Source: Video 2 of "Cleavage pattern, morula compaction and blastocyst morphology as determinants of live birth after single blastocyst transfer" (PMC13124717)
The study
A retrospective single-clinic study of human embryos from IVF or ICSI, cultured undisturbed in time-lapse incubators (EmbryoScope or EmbryoScope+; 37 °C, 6% CO2, 5% O2). The authors reviewed the image series for the first two mitotic divisions, the compaction of cells at the morula stage (normally day 4) and blastocyst morphology, and compared these with clinical outcomes after transfer.

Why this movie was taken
It is one of five example movies illustrating the categories used to score embryos. It shows one embryo in a culture well (label "Well 2"), in a single grey-scale transmitted-light view, with no stain or fluorescent marker. The printed clock runs from 0.4 to 139.3 h; 417 frames, so about 20 min apart on average (the methods state 15 min, in several focal planes). No scale bar; fertilisation method and patient details are not given.

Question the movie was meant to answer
How does this embryo divide in its first and second mitotic rounds (how many cells, and when), and how do its cells behave afterwards?

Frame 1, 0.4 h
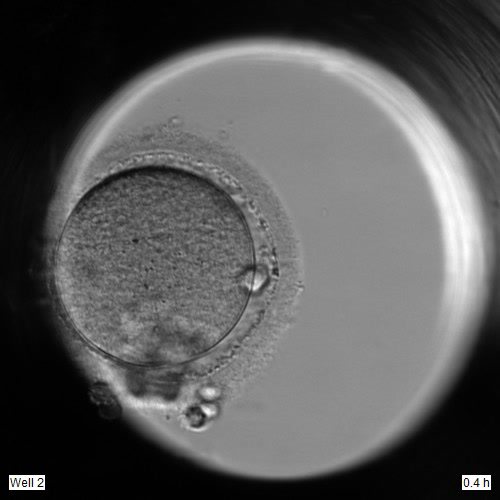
The system is a single human egg at the very start of development, still one cell inside its zona pellucida, the glycoprotein coat that will hold the dividing cells together. Normally, sperm-triggered calcium oscillations release the egg from metaphase II arrest. It then extrudes a second polar body and forms two pronuclei, whose chromosomes are divided by a bipolar spindle at first mitosis. Two cells become four, mostly using maternal RNA and protein; the embryo's genome takes over around the 4–8-cell stage, before compaction and blastocyst formation. The movie tests whether the first two mitoses follow this pattern, since an abnormal spindle can split one cell directly into three or more, and what the daughter cells do afterwards.

Here the cytoplasm is a smooth-edged, finely granular sphere with no visible pronucleus or furrow, as expected before pronuclei assemble. A small body in the perivitelline space is probably the first polar body; I cannot identify a second, so completion of meiosis II is not shown. Granular material lines the inner zona, and a few cells outside it are probably leftover cumulus or corona cells. An egg this bare at 0.4 h suggests ICSI, if the clock starts at insemination, though sperm entry itself is not visible.

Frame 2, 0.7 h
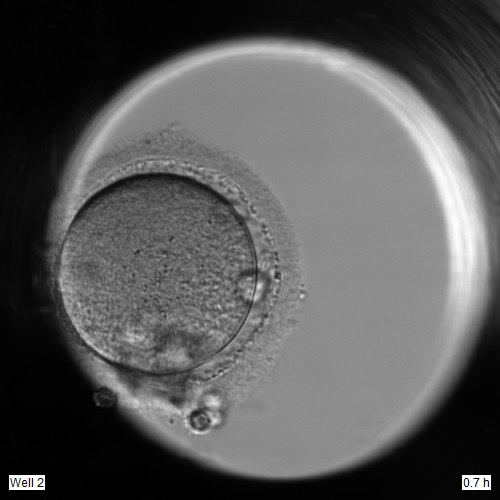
The egg is still one rounded cell, with no visible step of development over these roughly 20 minutes. It shows no furrow, no pronucleus and no second polar body that I can identify. The egg, its zona and the attached outer cells have moved together by a small amount, so the whole egg has probably settled in the well rather than changed shape. The granules look slightly rearranged and the probable first polar body less crisp, but a small change in focus or tilt would explain both, so neither is evidence of cytoplasmic streaming.

This quiet fits the expected timing. In other time-lapse studies of ICSI eggs, the second polar body usually appears about 2–4 h after injection and pronuclei several hours later. If sperm has entered, the egg could already be producing calcium oscillations that drive the destruction of cyclin B and securin and so completion of meiosis II, but unstained transmitted light cannot show that.

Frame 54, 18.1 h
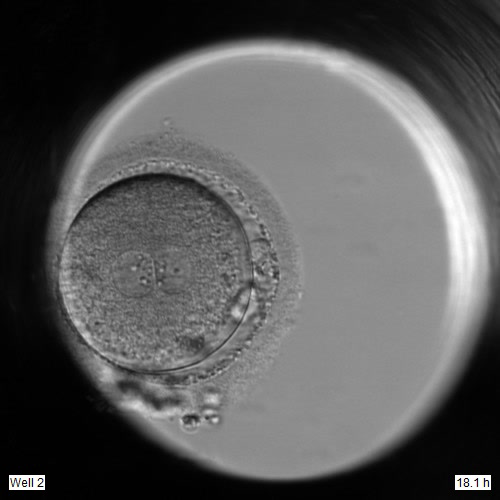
The egg has become a two-pronuclear zygote and is preparing both genomes for first mitosis. A second small body appears beside the probable first polar body between 2.4 and 2.7 h, where none was seen before, so the egg very likely finished meiosis II then by extruding its second polar body. One faint pronuclear outline is visible near the centre by about 6.4 h and two by 6.7–7.1 h. They lie pressed together by about 8 h and enlarge for several hours more. Two pronuclei fit normal fertilisation, though their parental origins cannot be told apart.

In other work, microtubules from the sperm centrosome and dynein bring the pronuclei together. The rounded nucleolar precursor bodies inside them now lie mostly toward the shared interface. In human and bovine zygotes, chromatin clusters there too, near the centrosomes, which helps the spindle capture both genomes. DNA replication is probably under way or finished, but is not visible. Both envelopes remain intact at 18.1 h, so mitosis has not begun; mammalian pronuclei do not fuse first.

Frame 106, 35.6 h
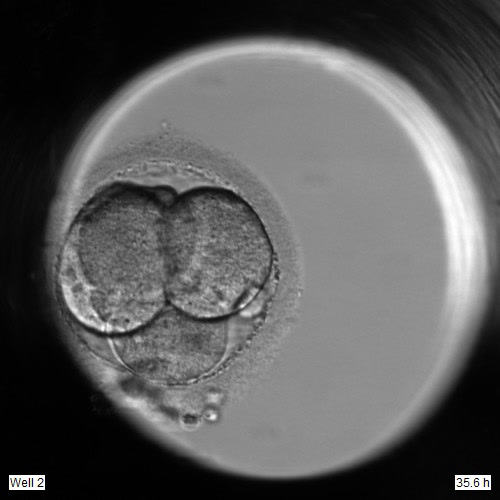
The embryo has completed two rounds of cleavage, most likely one cell to two and then two to four. The pronuclear envelopes vanish between 18.4 and 18.8 h, the zygote elongates by 20.2 h, and a single furrow splits it into two similar blastomeres by 20.5 h. Only afterwards, from 20.8 to 22.2 h, does the lower blastomere fold into two or three lobes; by 22.5–22.8 h it is one smooth cell again. The lobes follow the finished furrow and last under two hours, too short for a cell cycle, so cortical ruffling driven by actomyosin explains them better than extra daughters. Such movement after the first division is common in human embryos (PMC6521525). Without visible nuclei, a lobe that briefly pinched off and re-fused cannot be excluded.

Both cells divide almost together between 30.5 and 30.9 h, giving four outlines about 10 h after the first cleavage. A fifth, smaller outline stands out from the right cell at 31.2 h and blends back into it by about 34.6 h. This is probably more lobing of one cell, although a brief unequal division with re-fusion (reverse cleavage) remains possible. At 35.6 h the embryo again looks four-celled, with one blastomere largely hidden behind the left one.

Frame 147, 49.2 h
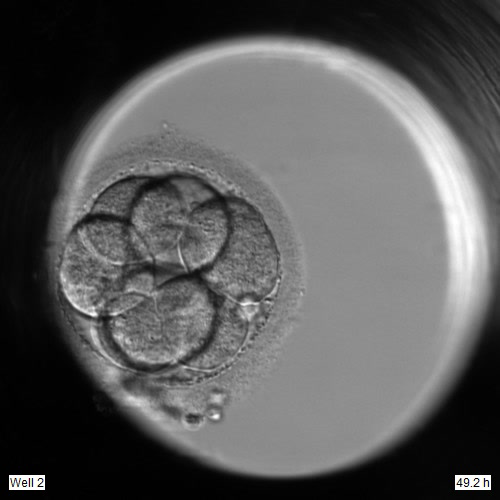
The embryo has gone through its third cleavage round, from four cells to about eight overlapping outlines. Through 40.9 h all four cells stay undivided, one still showing only its edge behind the upper pair. The right cell has split by 41.6 h and the left one by about 43.2 h. More outlines appear through about 46 h, so the divisions are staggered over roughly 4–5 h. A stagger of this size usually reflects small differences in cycle length between sister cells.

The first three rounds begin about 10–11 h apart. That is somewhat short for a human embryo, whose second cleavage cycle averages about 12–13 h (PMC5081708), but it leaves time for DNA replication, unlike the intervals under 5 h that define rapid direct cleavage (PMC10772106). The large lower cell comes to the front as the left cell divides, so it is probably a third-round daughter and not a blastomere that has failed to divide.

From about 47 to 49.2 h the arrangement barely changes, so the round has probably ended. Outlines remain rounded and distinct, so there is no compaction. Major genome activation is expected about now, but cannot be seen here.

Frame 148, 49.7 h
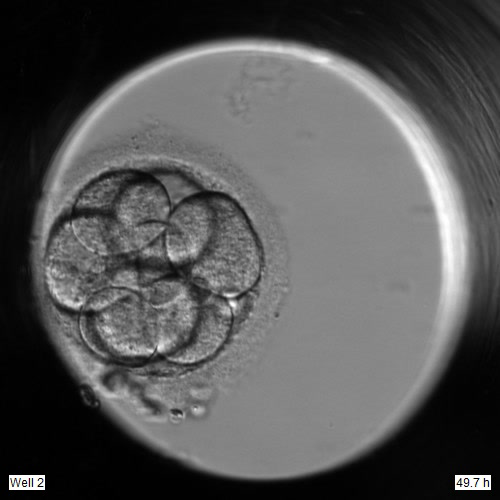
The embryo probably stays at about eight cells over this half hour, with no convincing new division. The large front cells keep their places among their neighbours. The boundaries now sharp beneath them, including those of two blastomeres behind the large lower cell, were already faintly present at 49.2 h, so a deeper focal plane explains their clarity better than new cleavage furrows. The large lower cell still looks undivided, although a furrow along the viewing axis could be missed. The lens-shaped body between the left and lower cells looks like the overlap of two full-sized cells, so little true fragmentation is evident.

The cells still meet as rounded spheres, implying that cortical tension outweighs cell–cell adhesion. In mouse and human embryos, compaction begins later, as actomyosin contractility rises at the cells' outer surfaces and E-cadherin maintains their contacts.

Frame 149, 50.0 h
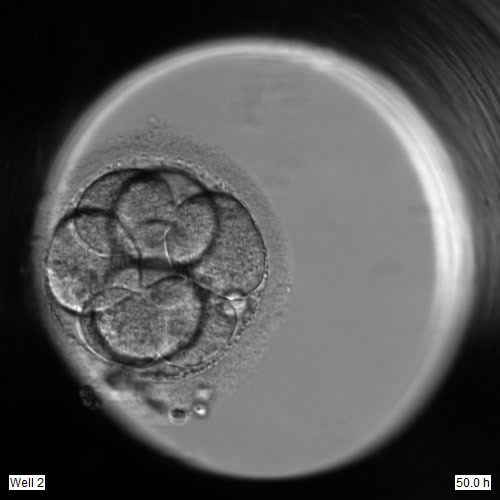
The embryo holds at about eight cells, with no division that I can confirm in these 20 minutes. The large lower blastomere keeps a continuous rounded rim. The notch beneath it at 49.7 h is now only a faint boundary between the two cells behind, which further supports overlap over a cleavage furrow. The upper middle cell now seems to reach farther toward the embryo's centre. Part of that edge was already faintly present, so a changed focal plane explains it at least as well as a cell relaxing or sliding after division.

Most blastomeres are probably in interphase, copying DNA and beginning to rely on their own transcripts, but their nuclei cannot be read here. The lower cell probably arose in the third round like its neighbours; its larger outline may come from lying in front and slightly flattened, or from an unequal division. Clear gaps remain between the rounded cells, so compaction has not begun.

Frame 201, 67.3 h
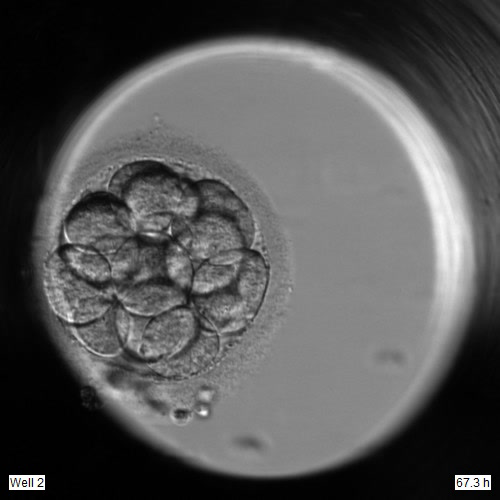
The embryo has completed most or all of its fourth cleavage round, going from about eight cells to roughly 14–16 overlapping outlines. The blastomeres barely change through 60.3 h. By 61.0 h the large right cell has been replaced by smaller ones and the upper group is rearranging; the left cell divides by about 62.3 h and the large lower cell last, by 63.3 h. The burst therefore spans only about 3 h. The daughters are smaller within the same zona, as expected when cleavage partitions cytoplasm without growth.

This round starts about 19 h after the third, against 10–11 h between the earlier rounds. A longer cycle at the 8-cell stage fits the time needed to switch to the embryo's own transcripts, although the movie shows only the pause. Human embryos with transcription blocked usually arrest at the 4–8-cell stage, so this advance fits successful genome activation without proving it. At 67.3 h the cells are packed more closely but keep rounded, separate borders, so compaction is still not evident.

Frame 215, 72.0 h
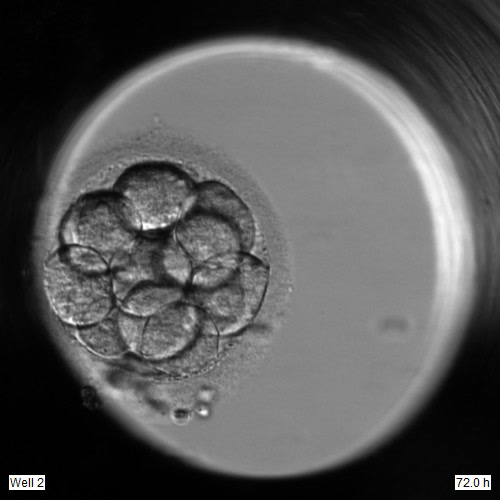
The embryo is between division rounds, holding at roughly 14–16 cells with no new cleavage that I can confirm. After the burst at about 61–64 h, most blastomeres keep their size, neighbours and smooth rims for nearly 5 h. They are probably in interphase, replicating DNA and increasingly using embryonic transcripts, though no nuclei can be read.

The main change is a slow shift of the upper cells. The front upper blastomere gradually comes to cover the one behind it, and by 71.3–72.0 h they share one broad outline. Sliding or a slight change in focus explains this best, although cell re-fusion cannot be excluded. A second contour within the upper-left cell is probably also an overlapping neighbour, as no furrow was seen forming.

The cells still bulge separately, with deep clefts at the embryo's surface. Close packing has therefore not become compaction: the outer-surface contractility needed to flatten them together has probably not yet risen enough. At day 3 this is not late.

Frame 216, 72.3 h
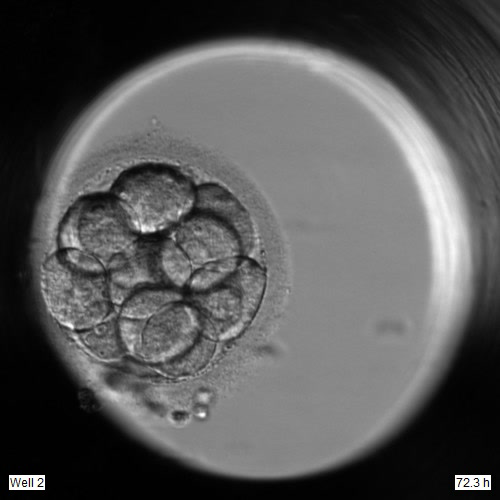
The embryo stays at about 14–16 cells over these 20 minutes, with no new division that I can confirm. The clearest change is among the lower blastomeres. The upper edge of the lens-shaped area now runs smoothly into the left rim of a larger rounded cell, much of which was already visible at 72.0 h. The lens is therefore probably where this cell overlaps a central neighbour, not a small daughter or fragment. A slight slide or tilt of the cells, or a small focus change, would explain the new alignment better than a furrow or re-fusion.

Tiny round bodies are clearer in the lower-left and upper-right cells. They could be nucleoli or small vacuoles, but no nuclear envelope is visible to decide between them. The cells can still shift against one another and remain separated by deep surface clefts, so their contacts are probably still weak and compaction has not begun.

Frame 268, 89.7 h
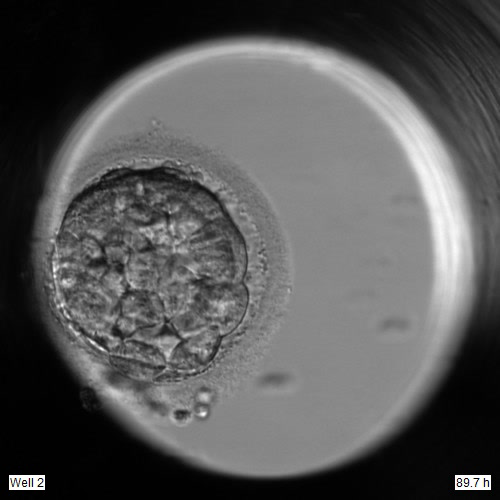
The embryo has divided again and compacted into a morula, and its cells are now becoming individually visible. At 77.0–78.0 h the borders among the central blastomeres soften, an early start to compaction. Between 78.3 and 79.3 h several upper cells are replaced by smaller ones, so at least part of a fifth cleavage round interrupts it, and through 82.0 h the cells bulge as separate lobes again. This fits mitotic rounding, which raises cortical tension in each cell and peels it from its neighbours. One flank cell stands almost free of the mass at 81.3–82.0 h, then is drawn back in. By 83.7–84.3 h most borders are lost and the mass has pulled away from part of the zona; by 86.7 h its surface is smoother still. Outer-surface contractility has probably risen enough to overcome cell rounding, with E-cadherin holding the contacts.

From about 87.7 h radial, wedge-shaped outlines reappear, and at 89.7 h smaller, angular cells show clear borders. A few lower cells still bulge, perhaps incompletely incorporated. The small angular gaps beside them could be early fluid spaces or loosened contacts; no blastocyst cavity is established. Outer cells are probably polarising and sealing tight junctions, a prerequisite for cavitation, but neither is visible here.

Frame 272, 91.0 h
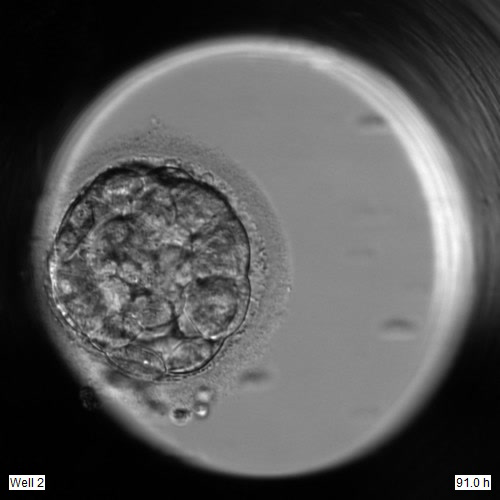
The morula is loosening inside while its outer layer stays continuous, probably early fluid accumulation mixed with cell rounding. One gap among the left inner cells opens by 90.0 h and persists, changing shape, to 91.0 h. The angular space above the two lower cells also lasts, which favours fluid-filled spaces over momentary loosening. In mouse embryos, ion transport by Na⁺/K⁺-ATPase draws water behind the tight-junction seal, and small pockets later merge into one cavity. No single cavity is established here.

On the lower right flank, a large granular cell becomes strikingly rounded from 90.0 h. It may be entering mitosis or detaching from its neighbours, but I see no furrow. A notch between upper outer cells is clear at 90.3–90.7 h and shallower by 91.0 h, as the mass fills the zona slightly more fully. The long curved boundary inside the upper left is new at 91.0 h. It could be a cavity edge or an overlapping cell rim. The two lower cells remain at the margin, so their incorporation is unresolved.

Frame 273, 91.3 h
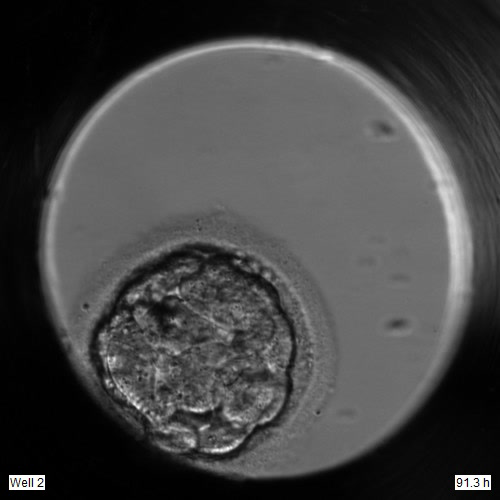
The embryo has been carried to a new place in the well within about 20 minutes, so most of this change is passive displacement rather than development. The whole morula has moved with its zona by over a third of its own diameter, while the well and the marks on its floor have barely shifted. Handling of the dish, such as a medium change, is likely, though not shown. The outer cells once near the lower zona are no longer visible.

The embryo keeps its size and its overall orientation: the two lower cells, with the dark angular space above them, still sit at the margin. That space surviving the move supports a real gap between cells. The long upper-left curve is lost, and straighter borders between broad, granular cells appear instead. Because focus or tilt has changed, I cannot call this cavity collapse or division. The lower-right cell looks less round, so mitotic entry or detachment remains unproven.

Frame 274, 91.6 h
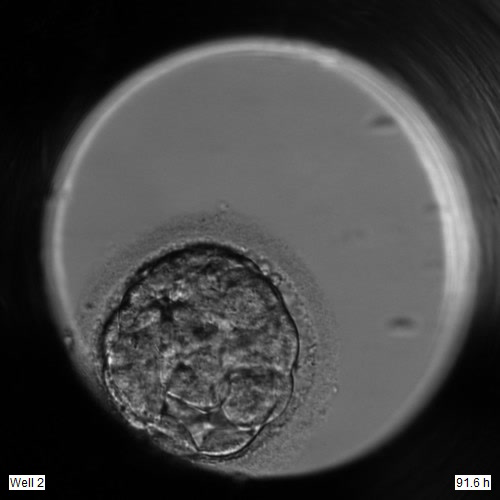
The morula is probably keeping and slightly widening the fluid spaces between its cells, but it has not expanded. The space above the two lower marginal cells now reaches farther up the left side of the central cell. Those two cells look thinner, drawn out along the outer border and meeting at a sharp corner. That shape fits early trophectoderm-like flattening over a pocket of fluid, although a changed focal plane also sharpens these edges. The dark gap among the upper-left inner cells persists as well, so there are still separate spaces and no single cavity.

The embryo's outline is rounder and its flank notches shallower at almost the same diameter, so tilt or focus explains this at least as well as rising internal pressure.

The granular lower-right cell again shows a smooth, round rim, so its less round look at 91.3 h was probably optical. With no furrow after about 1.6 h, slow mitosis and weak attachment to its neighbours both remain possible.

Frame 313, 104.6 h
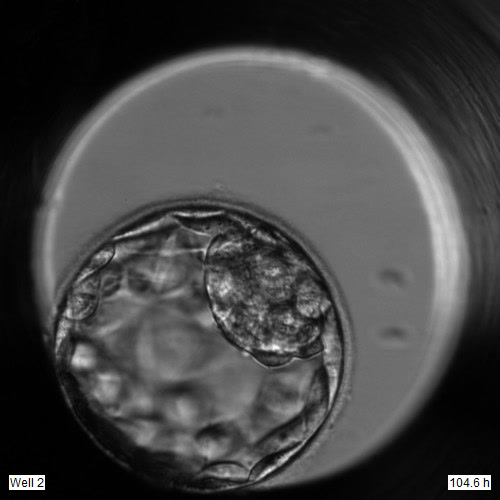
The embryo has become an expanded blastocyst, its outer cells pumping fluid inward faster than it leaks out. The space above the two lower cells opens into an obvious cavity from 92.0 to 93.0 h and dominates that side by 94.0 h. A second large space lies on the upper left by 96.0 h, and the two appear joined by 102.6 h. This confirms that the earlier gaps included real fluid pockets. Diameter grows nearly 1.5-fold, roughly threefold in volume if spherical, and the zona thins markedly under this pressure. Growth is not steady: between 100.3 and 101.0 h the embryo shrinks by about 5% in diameter, its trophectoderm thickens, and it recovers by 102.3 h, consistent with a small leak or contraction.

The outer cells, including those at the lower margin, stretch into a thin trophectoderm. Beside the granular rounded cell, a lobe bulges outward at 92.3 h, and by 93.6–94.3 h the cells there lie flat in the outer wall. The rounded cell may have divided into that wall, though no furrow is seen.

The inner cell mass is first a broad wedge, drawn to a point where a strand tethers it to the opposite wall. It rounds into a compact oval during the brief contraction, while a fine strand still spans the cavity at 102.0 h. Reduced wall tension, strong inner-cell adhesion or a change of view could explain the rounding; loss of the strand is not required. Epiblast and hypoblast may be separating, but cannot be distinguished here.

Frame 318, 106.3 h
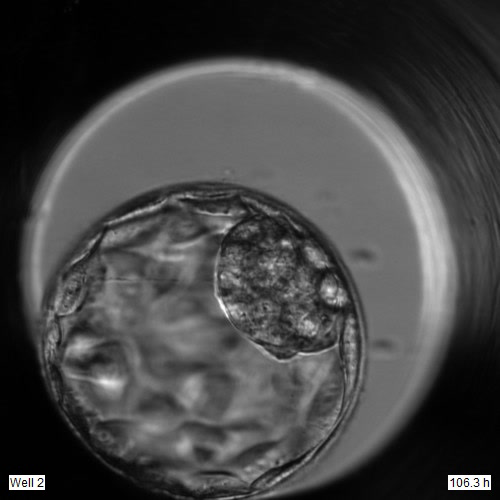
The blastocyst is still expanding, so its trophectoderm is sealed well enough to hold fluid as ion transport draws more in. Over 1.7 h the embryo widens by roughly 8–9%, about a quarter more volume if spherical, without visible collapse. The zona thins further as cavity pressure stretches it. Along the lower right wall, trophectoderm cells that bulged inward at 104.6 h now lie flatter, so the layer covers more area by spreading. Cell division may contribute but cannot be confirmed.

The inner cell mass stays a compact, smooth-edged oval against one wall and barely grows, so the added volume is mostly cavity. Round bright bodies near its outer side become clearer and could be vacuoles or rounded cells; they do not establish epiblast–hypoblast sorting. A very fine line still spans the cavity to the opposite wall, probably a stretched remnant of cell contact, though it may not be the strand seen earlier. No breach of the zona, and so no hatching, is visible.

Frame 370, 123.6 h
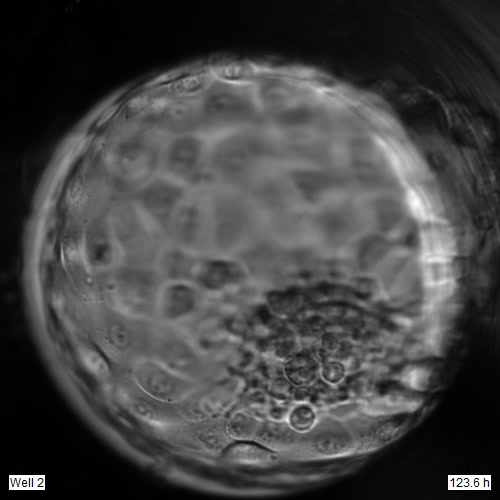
The blastocyst collapses inside its zona, refills and then hatches, probably completely. It was displaced at 106.6 h and turned by 109.0 h, so the mass's rounder shape may be a face-on view. Its diameter grows by roughly 8% through 114.6 h, and more trophectoderm cells bulge along its wall. A contraction of about 10% at 115.6 h recovers by 117.0 h. Between 118.3 and 119.0 h its diameter then falls by about 30%, roughly two-thirds of the volume if spherical. The zona stays behind as a wide, thin shell, so the fluid left the cavity and the zona did not squeeze the embryo. The embryo fills the shell again by 120.0 h, so the trophectoderm had resealed. Failed junctions or failed ion pumping are the causes usually proposed, but neither is established (PMC10546075).

By 120.6 h lobed cells project beyond the zona on the inner-cell-mass side, and from 121.3 to 122.6 h the embryo forms a figure eight, with its waist presumably held by the opening. The mass is among the first parts out. The trailing part draws in at 123.0 h, and by 123.3 h the outline is round with no waist, which is why I think escape is complete or nearly so. In other work, pressure and proteases both help open the zona; the breach itself is not seen forming.

The mass turns knobbly and rounded cells lie loosely around it by 123.6 h. Hypoblast sorting, weaker adhesion or dying cells could explain this. Flat trophectoderm cells show probable nuclei with nucleoli.

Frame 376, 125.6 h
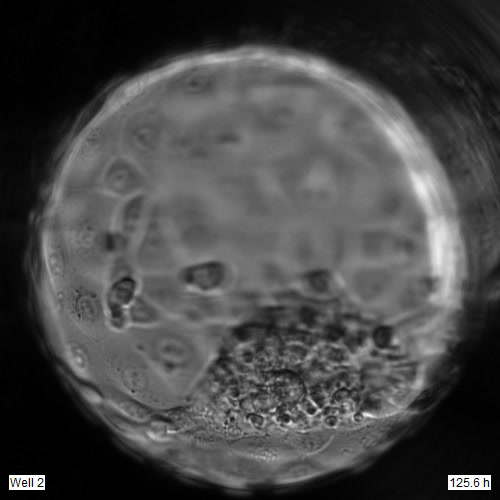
The blastocyst is holding its expansion while its trophectoderm keeps dividing. On the side away from the inner cell mass, a paired, rounded body at 124.6 h is replaced by 125.0–125.3 h by flatter, angular cells in nearly the same place. This is probably one trophectoderm mitosis, with the daughters spreading again within about 20–40 minutes to maintain the sealed wall. Two other dark, rounded cells stay round throughout, and one becomes lobed. Slow mitosis is possible, but extrusion or death fits that persistence better.

The inner cell mass is again a cohesive dome with a sharp cavity-facing edge, so its loose look at 123.6 h was at least partly tilt or focus. Small beads at its margin could be blebs, dying cells or hypoblast.

The pale line outside the far wall disappears by 124.6 h, and by 125.0 h cells bulge directly at that margin. This fits an embryo now free of its zona. The edge of the well floor forms much of the visible outline, so growth can no longer be measured, but the cavity shows no collapse.

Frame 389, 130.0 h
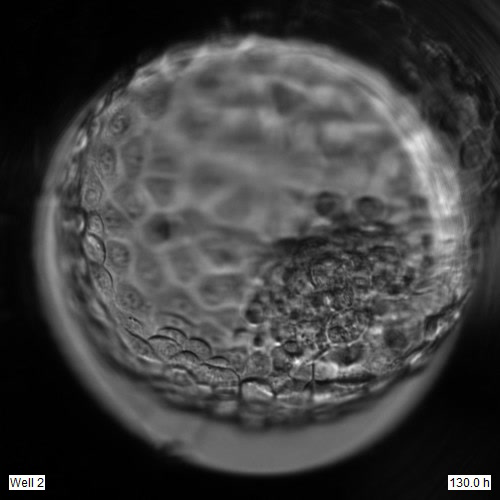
The hatched blastocyst collapses between 127.3 and 127.6 h, within a single 20-minute interval, then refills, so its trophectoderm leaked only briefly before resealing. Visible diameter falls by at least about a quarter, more than half the volume if spherical; the well edge had hidden its full earlier size. By 128.0 h it is already widening, and by 130.0 h it has recovered to about nine-tenths of the earlier visible diameter, presumably as ion transport draws water back in. With no zona squeezing it, the fluid was expelled by the wall's own tension, or by active contraction. In other work, collapses follow junction failure, often near dividing or rounded cells, or increased contractility. Rounded cells persist through 127.3 h, but the leak site is unseen.

Released from stretch, the trophectoderm cells become smaller in area, thicker and polygonal, then flatten as the wall spreads again. The inner cell mass first rounds into a compact ball, then looks more irregular as tension returns.

The retracted wall has a bare, scalloped edge with no zona around it. A faint curved band, with a small dark body inside it, lies in the space the embryo vacated; it is probably the shed zona, out of focus. Both support completed hatching.

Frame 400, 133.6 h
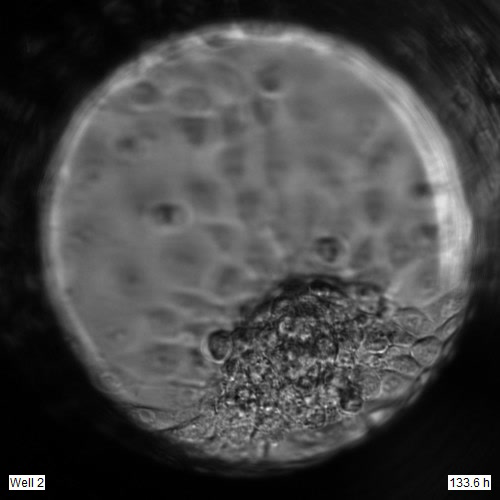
The blastocyst finishes refilling after its collapse, so the trophectoderm has resealed well enough for fluid pumping to restore at least most of its earlier size. The gap between the embryo and the lower well edge narrows quickly and is nearly closed by 131.3–132.0 h. Later growth cannot be measured, because the well edge now limits the visible outline. Along the lower left, the bulging, scalloped cells stretch into a smooth wall, and polygonal cells elsewhere broaden as their borders fade, although focus adds to the fading. No further collapse is seen.

The inner cell mass moves with the lower wall and becomes a cohesive dome with a darker cavity-facing edge, still beaded inside. Stretching or a change in viewing angle could explain this, and hypoblast formation is not shown. Rounded cells persist at its margin and on the trophectoderm; one just above the mass stays round from about 130.3 h, longer than typical mitosis, favouring extrusion or death. Fine creases run toward the mass from the lower left, probably reflecting tension in the stretched trophectoderm.

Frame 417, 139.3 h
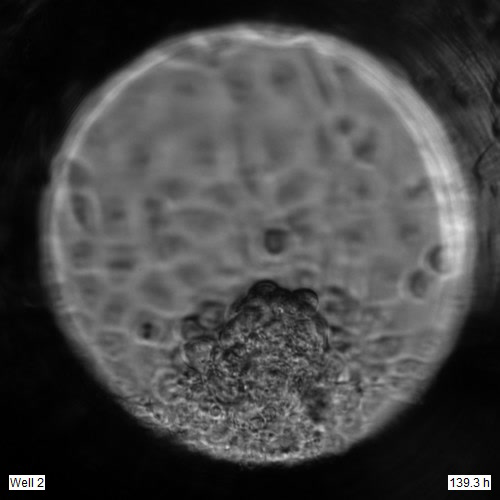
The blastocyst remains fully expanded to the end of the movie, while its inner cell mass tightens. Between 133.6 and 138.3 h the broad, beaded dome becomes a narrower, nearly spherical mass with a sharp edge, probably through strong adhesion and cortical tension among its cells. A slow turn of the embryo also carries it toward the middle of the lower wall, so part of the narrowing may be a change of view, and its lower border blurs again by 139.3 h. Rounded cells on its cavity-facing surface could be hypoblast or blebs.

The rounded cell just above the mass has now stayed round for about 9 h, which makes ordinary mitosis very unlikely and favours extrusion or death. By contrast, a pair of rounded cells first appears near the right wall at 139.3 h, possibly new trophectoderm daughters or cells turned into view.

Overall, the first two divisions most likely gave two and then four cells, with brief lobing after each, and the embryo still probably completed hatching despite two deep collapses.

